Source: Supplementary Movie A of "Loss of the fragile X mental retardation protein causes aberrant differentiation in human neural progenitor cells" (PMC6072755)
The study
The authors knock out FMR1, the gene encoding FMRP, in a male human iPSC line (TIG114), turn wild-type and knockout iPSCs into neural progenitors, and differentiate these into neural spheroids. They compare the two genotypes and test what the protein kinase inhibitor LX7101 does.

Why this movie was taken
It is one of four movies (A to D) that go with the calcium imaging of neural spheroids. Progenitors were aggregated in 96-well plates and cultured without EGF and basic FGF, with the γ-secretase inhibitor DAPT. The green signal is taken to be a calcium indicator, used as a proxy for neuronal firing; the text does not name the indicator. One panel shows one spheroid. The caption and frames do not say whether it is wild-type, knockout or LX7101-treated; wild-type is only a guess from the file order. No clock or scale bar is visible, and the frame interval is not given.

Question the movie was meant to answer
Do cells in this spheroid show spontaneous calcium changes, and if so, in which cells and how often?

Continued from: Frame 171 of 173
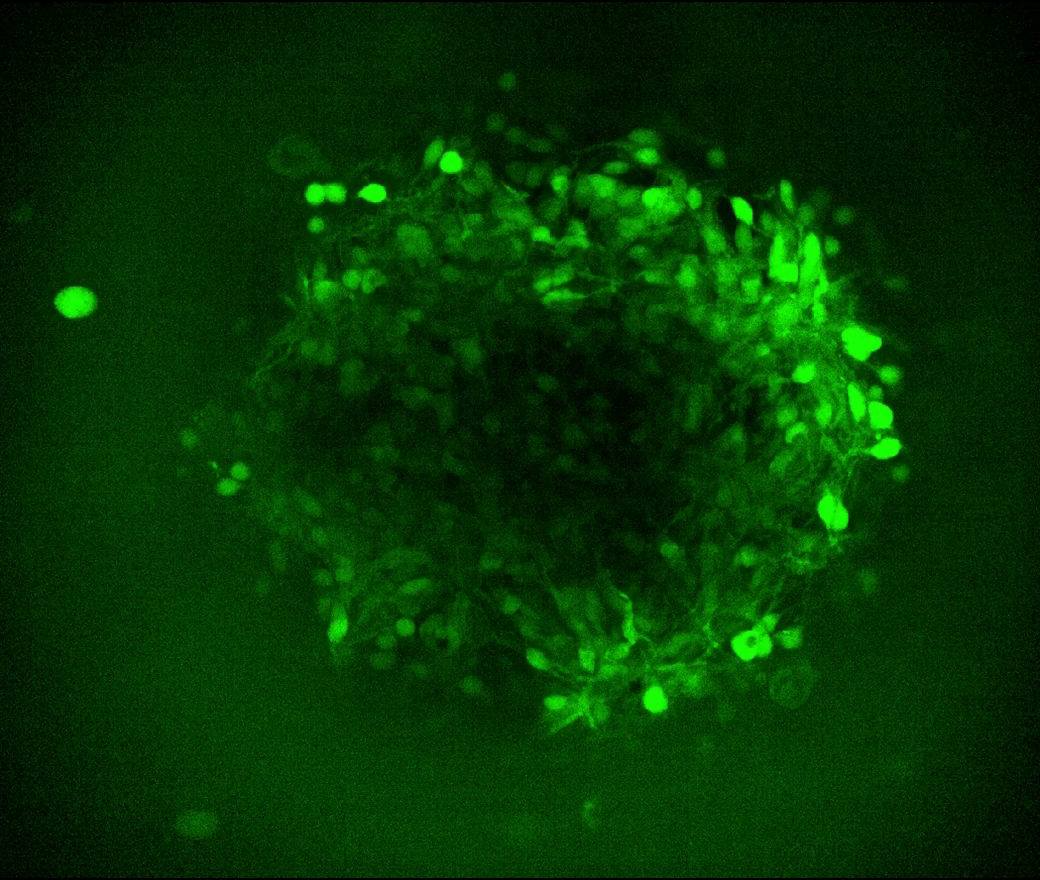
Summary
This spheroid is a packed ball of human progenitors becoming neurons after growth-factor withdrawal and Notch inhibition by DAPT. In young neurons generally, calcium enters through membrane channels or leaves internal stores, then pumps and exchangers clear it. Here, many cells showed such transients: an abrupt rise, often within one image, and a decay by half over about four to seven frames, commonly 30 to 50% above baseline. Whole somata fired, for example rim cells near frames 47, 87, 110 and 154, while touching or nearby cells stayed unchanged. Processes often rose with their own soma, as in the long-process rim cell (near frames 29, 39, 90, 110 and 150) and one of the paired cells at the inner rim (10, 56, 126 and 170). The marginal cell's branched process was bright at frame 1, faded by about 13 and relit in the same place near 50 and 81. Core cells fired too; one lit with its process near frame 116 and fired again near 144 and 164. No wave crossed the spheroid. Cells and medium dimmed together, mainly through bleaching, and the spheroid hardly moved.

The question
Yes: cells in this spheroid change calcium spontaneously. On the order of a hundred sites gave detectable rises, mostly in the rim but also in the core, in somata and neurites alike. Fast rise, slower decay and fixed position separate these events from bleaching or focus drift. Most sites were seen to fire once and some two to four times, with the busiest cells reaching about five to seven transients. Rates per second cannot be given because the frame interval is unknown, and about a third of the frames repeat the one before, leaving some 120 distinct images. Onsets were scattered, coinciding only slightly more than chance predicts. Process-bearing active cells are probably neurons, but progenitors and glia are not excluded: in embryonic cortex, proliferative cells show store-driven transients without electrical activity [PMC4877528]. Saturated rim cells and the dim core hide further events, so the count is a minimum. Genotype and treatment effects cannot be judged.

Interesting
Firing is mostly single-cell, yet two neighbouring rim cells rose together twice, near frames 114 and 163. Irregular single-cell transients before synchronised bursts are typical of young cultured cortical neurons, and gap junctions often support early synchrony [PMC4877528]. I am confident of the joint events but not of coupling, since one process could link the two bodies. Paired recording, dye filling and gap-junction or synaptic blockers would test it.

The core is dim but not silent. Its transients are small in absolute terms yet can be a large fraction of the weak resting signal. Poor loading and light loss are therefore enough to explain much of the rim-core difference, although less mature cells remain possible. Two-photon imaging, a genetically encoded indicator and sectioned staining for neuronal and progenitor markers would tell.

Some cells may be dying. A bright detached body below the spheroid fades to a faint remnant between frames 1 and 171, faster than the medium bleaches and without the rise and fall of a transient, perhaps through faster bleaching or leakage from a failing membrane; part of its apparent shrinkage comes from early saturation. Large hollow, ring-like bodies also sit at the margin. Confidence is low. Propidium iodide with a caspase-3/7 reporter, alongside calcium imaging, would tell.

